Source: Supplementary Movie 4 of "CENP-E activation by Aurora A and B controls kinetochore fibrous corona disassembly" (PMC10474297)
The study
The authors use mutants, RNAi, inhibitors and live imaging in human cells to ask how phosphorylation by Aurora A and B kinases affects CENP-E, a microtubule plus-end-directed motor that is part of the fibrous corona, the outermost layer of the kinetochore.

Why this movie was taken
To follow CENP-E in U2OS cells entering mitosis in nocodazole, which depolymerises microtubules. Top row: GFP-CENP-E wild type. Bottom row: GFP-CENP-E T422A, which cannot be phosphorylated at the Aurora A/B site. Left: GFP alone in grey. Right: merge, GFP in green and, apparently, DNA (H2B-RFP) in magenta. The supplement instead lists DNA as blue and SiR-tubulin as red, so the magenta assignment is inferred and whether tubulin is displayed is unsure. Spinning-disk confocal, maximum projections of z-planes 1 µm apart. Clock is hour:min, 00:00 to 00:34, 18 frames, about 2 min apart. No scale bar is visible in the frames supplied.

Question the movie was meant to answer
Without microtubules, where is each version of CENP-E over time, and do the two differ?

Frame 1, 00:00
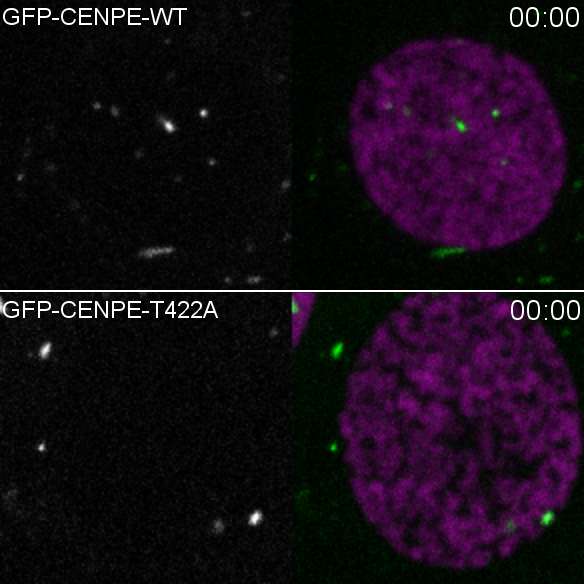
CENP-E is a large plus-end-directed kinesin that joins the fibrous corona, the outermost kinetochore layer, early in mitosis and helps carry chromosomes toward the spindle equator. In other work, Aurora kinases phosphorylate it at T422, near the motor domain, which alters its motor activity and PP1 binding. Normally, end-on microtubule attachment lets dynein strip the corona; without microtubules, the corona persists and often expands into crescents. Nocodazole therefore removes both the tracks CENP-E walks on and the route for stripping, so the movie can test whether T422 phosphorylation is needed for CENP-E to load and stay at kinetochores.

Neither cell has entered prometaphase. Chromatin still fills a smooth-edged, rounded nucleus, implying an intact envelope that probably keeps this cytoplasmic motor from the centromeres. The coarser, cord-like chromatin in the T422A cell suggests that condensation has begun there, perhaps further than in the wild-type cell. Neither version shows the many paired spots expected of kinetochores. Instead, a few CENP-E foci lie around the nuclei, along with a short rod beside the wild-type one; these could be motor clusters or drug-resistant microtubule remnants. Foci overlapping the chromatin may sit above or below it, because this is a projection. Their different numbers cannot yet be attributed to the mutation.

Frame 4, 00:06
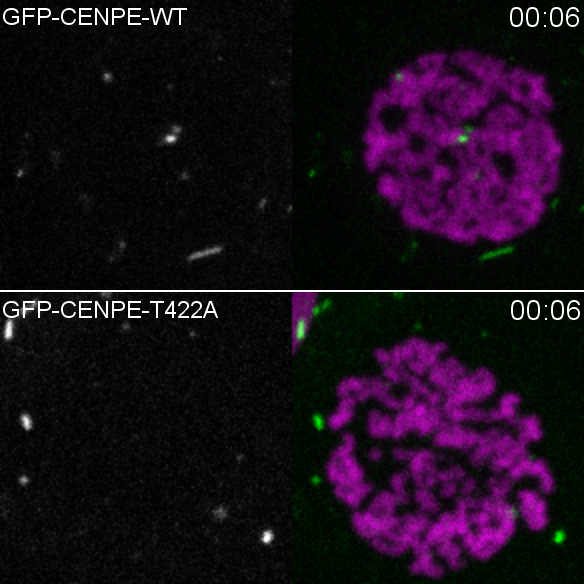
Both cells are passing from prophase toward prometaphase, compacting their chromatin into chromosomes, most likely through condensin and Cdk1 activity. The T422A cell leads by roughly one frame: its nuclear outline is still largely smooth at 00:02, but by 00:04 chromosome arms project from a ragged edge, and by 00:06 they are thick and separated by gaps. The wild-type nucleus stays round until 00:04, then contracts and becomes lobed by 00:06. The envelope is unlabelled, but soluble CENP-E reports on it faintly: at 00:06 it is still dimmer over the wild-type nucleus than in the cytoplasm, whereas over the T422A chromosomes that difference has almost gone. The barrier has therefore probably opened in the T422A cell first.

Neither CENP-E version has yet formed a kinetochore-like set of spots. In other work CENP-E docks first on BUBR1 at the outer kinetochore, within minutes, and more slowly through the corona (PMC7617963), so its absence in T422A at this moment is not yet a defect. The existing foci persist, and the bright T422A focus that overlapped the nuclear edge now lies clear of the chromatin, supporting a cytoplasmic location. The wild-type rod shifts alongside the nucleus at similar length, suggesting a stable structure, perhaps a drug-resistant microtubule fragment.

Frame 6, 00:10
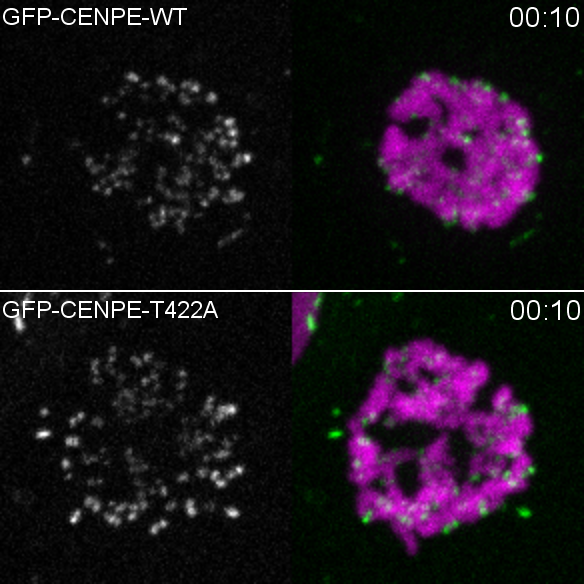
CENP-E is now loading onto kinetochores in both cells, so neither microtubules nor T422 phosphorylation appears necessary for this initial recruitment. Faint spots appear across the chromosomes of both cells at 00:08 and roughly double in brightness by 00:10, many in the close pairs expected of sister kinetochores. Loss of the nuclear barrier probably lets cytoplasmic motor diffuse to the kinetochores; in other work its fast receptor is BUBR1, with the corona adding a slower binding site (PMC7617963). Endogenous CENP-E, if present, could help by dimerising with the mutant.

By 00:08 soluble CENP-E is no longer dimmer over the wild-type chromosomes either, so its barrier opened between 00:06 and 00:08, just as its spots appeared. The T422A cell seemed to open about a frame earlier yet shows its first spots in the same frame. Its loading may therefore lag opening by a minute or two more, but two-minute sampling of one cell cannot establish this.

The wild-type chromosomes draw into a tighter mass, while the T422A set stays more open. The wild-type rod loses about half its signal between 00:06 and 00:08 without clearly shortening, perhaps losing motor to kinetochores or leaving the imaged planes; bright T422A cytoplasmic foci persist.

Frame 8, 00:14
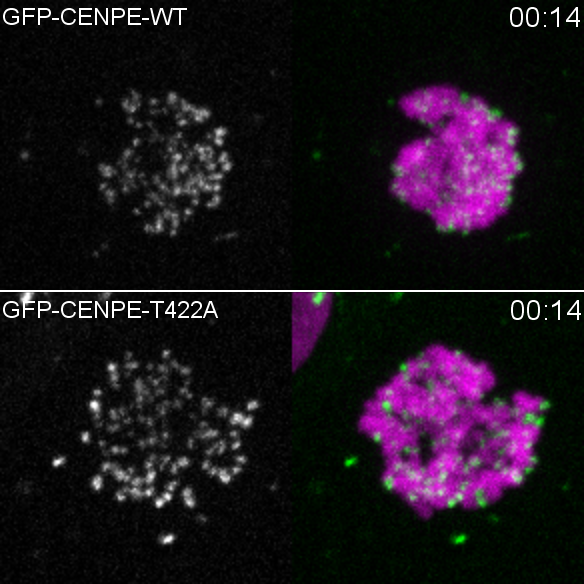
Both CENP-E versions keep accumulating on kinetochores, so T422 phosphorylation still looks dispensable for early retention as well as recruitment. Individual spots brighten by roughly a third since 00:10 in both cells, and the summed chromosomal signal rises by about 30% in wild type and nearly 40% in T422A, so the enrichment is real loading and not only crowding. Wild-type intake is already slowing between 00:12 and 00:14, while T422A is still climbing. Peripheral T422A kinetochores remain brighter than interior ones, which are catching up; overlapping foci or projection could contribute. Distinct corona crescents are not resolved.

Chromosomes gather inward in both cells: the wild-type mass shrinks and keeps a deep cleft, while the T422A set narrows its central gaps without closing them. Without spindle forces, an actomyosin network on nuclear-envelope remnants could drive this; in U2OS cells it shrinks the chromosome set soon after envelope breakdown, and the shrinkage also occurs in nocodazole (PMC6634967).

Bright T422A foci remain outside the chromosomes, though the lower one cannot be followed securely from 00:10 to 00:12: it may have met the chromosome edge while another spot was left behind as the chromosomes withdrew. A similar focus beside a neighbouring, smooth interphase-like nucleus suggests foci do not require mitotic entry. The dim wild-type rod also persists.

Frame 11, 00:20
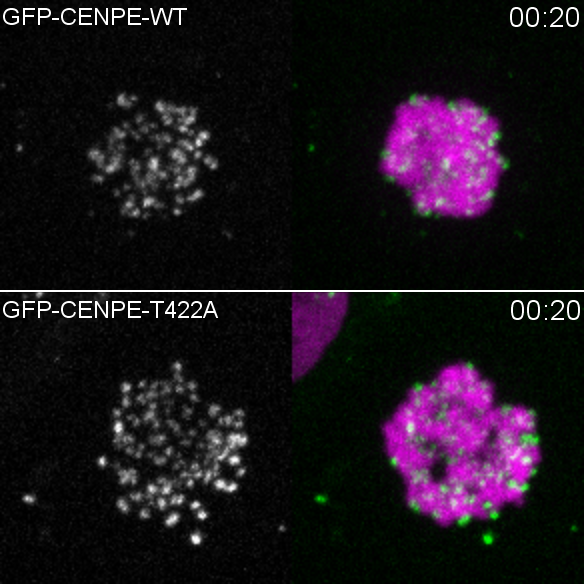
Kinetochores now hold both CENP-E versions near a plateau, about ten minutes after loading became obvious, but the two cells reached it at different times. Wild-type signal has been flat since about 00:14; T422A gains roughly another tenth and levels off by about 00:18. In both cells the spots stay on the chromosomes, with no clear loss and no spread into resolved crescents. Without microtubules for dynein to strip the corona along, binding and release are probably close to balanced, and blocking T422 phosphorylation does not visibly upset this. The slower filling could reflect the mutation, a larger cytoplasmic pool or cell variation. T422A interior spots have caught up partly: peripheral ones are now about 1.5 times brighter, down from nearly twofold at 00:10.

Chromosomes keep gathering inward, and each set has lost about a fifth of its projected area since 00:14. The wild-type set closes its deep cleft by 00:18, while the T422A set keeps a notch and an internal gap. Starting size and shape could explain this difference as well as genotype.

The wild-type rod fades to a faint dot, consistent with a microtubule remnant finally depolymerising or drifting out of the imaged planes. One T422A cytoplasmic focus nears the chromosomes slightly, while another moves well away.

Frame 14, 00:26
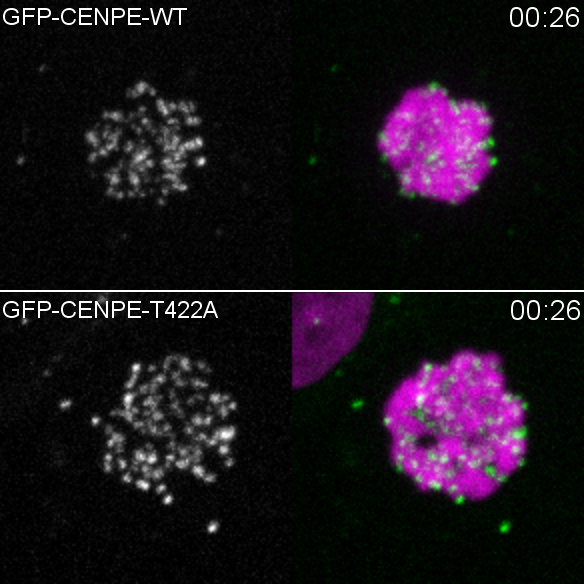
Both cells hold a prometaphase-like state, with CENP-E retained at kinetochores about 16 minutes after loading became clear. The summed signal eases by only about 5% since 00:20 in both cells, small enough for bleaching, so the case grows that T422 phosphorylation is not needed for retention when microtubules are absent. Some wild-type spots now look like short bars. These could be sister kinetochores blurred together, neighbours packed side by side, or slight corona expansion, and the projection cannot separate these. In other work the clearest crescents were described after overnight nocodazole (PMC10630089), so their absence here may reflect the short time.

Chromosome gathering has slowed in both cells, each set losing a little over a tenth of its projected area since 00:20. The T422A notch shallows, but the set still covers about 1.6 times the wild-type area, as it did at 00:20, so it is not catching up. Its nucleus was already larger at the start, which makes a genotype effect unnecessary to explain the difference.

The T422A focus that seemed to be nearing the chromosomes did not dock and now lies clearly apart, so its approach was probably just drift; the other focus has come back closer. Such foci may be aggregates unable to exchange readily with the corona.

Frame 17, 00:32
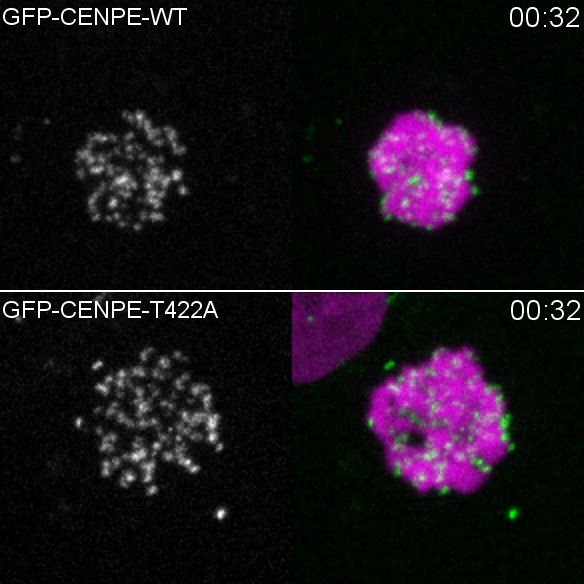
Kinetochores in both cells still hold CENP-E, about 22 minutes after loading became clear, and distinct corona crescents still do not appear. The T422A spots dim at 00:32, but its DNA signal dims with them, so the chromosomes probably moved partly out of focus instead of losing motor. T422 phosphorylation therefore still looks dispensable for retention without microtubules; whether it matters when the motor can walk is not tested here.

The wild-type chromosomes shift together rather than individually: two bright kinetochores at the edge and a short central bar keep roughly the same arrangement as the mass moves by about a quarter of its own width. Whole-cell movement or flow of cytoplasm could carry the set, since spindle forces should be absent.

Chromosome gathering is nearly spent in both cells: each set loses only about 6% of its projected area since 00:26, and the T422A internal gap persists. Something may occupy the gap, or contraction may be ending. One T422A focus drifts close to the chromosome edge without docking, while another stays apart, again consistent with aggregates that exchange poorly with the corona.

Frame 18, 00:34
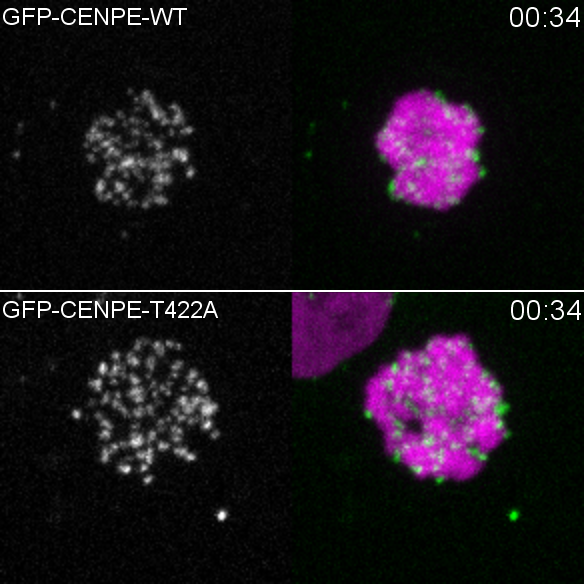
Kinetochores in both cells still carry CENP-E at the end of the movie, about 24 minutes after loading became clear, without resolved crescents. Summed signal is down about 15% from its peak in both cells, a shared easing that bleaching could explain. T422A signal recovers most of its dip at 00:32, supporting a focus effect. Without microtubules, wild-type and T422A therefore look alike in where CENP-E goes and in retention. One cell each, with possible help from endogenous CENP-E, cannot exclude modest differences.

Both chromosome sets move largely as units. The wild-type edge pair and central bar travel together, though the side notch deepens slightly, so the mass still deforms. The T422A set also shifts, keeping its internal gap, while its bright outlying focus hardly moves. That mismatch argues against simple stage drift and suggests cytoplasmic flow or cortical contraction, with the focus held elsewhere.

The T422A focus near the chromosome edge is no longer separate. A bright spot lies over the chromosomes almost exactly where the focus had been, mainly because the chromosomes moved toward it; projection cannot distinguish docking from overlap, or from a kinetochore carried to that place. Any role for T422 in motor walking or microtubule-dependent corona stripping remains untested here.

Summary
CENP-E is a cytoplasmic motor that joins the outer kinetochore and fibrous corona once mitotic entry opens the nucleus. At 00:00 both nuclei are smooth-edged and exclude soluble CENP-E, with scattered foci around or over them and a rod beside the wild-type nucleus. By 00:06 chromatin has compacted into chromosomes in both cells. Soluble CENP-E spreads over the T422A chromosomes by 00:06 and over the wild-type ones by 00:08, so the envelope, though unlabelled, probably opens then. Kinetochores begin loading CENP-E at 00:08 in both cells and carry obvious spots, many paired, by 00:10. In other work the fast route is docking on BUBR1, followed by slower corona binding (PMC7617963). Wild-type signal levels off by about 00:14 and T422A by about 00:18; both then persist to 00:34, easing about 15%. Nocodazole should block dynein stripping of the corona along microtubules, which probably explains this stability. The chromosomes also gather inward, fastest before 00:20. The T422A set starts and ends larger, with a small gap. Without spindle forces, actomyosin contraction is a likely cause.

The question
Both versions lie outside the chromosomes as sparse foci before loading (00:00), appear on kinetochores at 00:08–00:10, and remain there at 00:20, 00:26 and 00:34. The movie answers where CENP-E goes clearly, and whether the versions differ only partly. Location, onset and retention look alike, so phosphorylation at T422 does not seem necessary for either recruitment or retention without microtubules. T422A took about four minutes longer to reach its plateau, and its foci were brighter; expression or cell-to-cell variation could explain both. One cell per version, possible endogenous CENP-E and no visible tubulin control leave smaller differences open. The authors' companion movies supply the contrast: with a spindle, T422A gathers at the poles and its kinetochores are nearly empty within about 20 minutes, but it stays on kinetochores when the dynein adaptor Spindly is depleted. Together these suggest that T422 phosphorylation protects CENP-E from microtubule-dependent removal and is not needed for docking.

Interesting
Kinetochores at the T422A chromosome periphery are nearly twice as bright as interior ones at 00:10, and about 1.5 times at 00:20, so the bias narrows without vanishing. Motor arriving from the cytoplasm may reach outer kinetochores first. Confidence is low, because projection, crowding and overlapping foci could mimic this; three-dimensional imaging with kinetochore and envelope markers would test it.

Chromosomes gather strongly under nocodazole. I am confident of the movement but only moderately of an actomyosin cause, although U2OS chromosomes are known to gather in nocodazole (PMC6634967). Acute myosin II or ROCK inhibition with actin imaging would test this, and many cells would show whether the T422A gap matters.

CENP-E foci persist outside the chromosomes, and one T422A focus remains apart at 00:34. They may be poorly exchanging aggregates, or motor left at centrosomes, since T422A already clusters at a centrosome before loading in the companion movies. FRAP with tubulin and centrosome markers would test this. Tracking is uncertain: the lower focus cannot be followed through 00:10–00:12, and the spot over the T422A chromosome edge at 00:34 could be the free focus or a kinetochore.

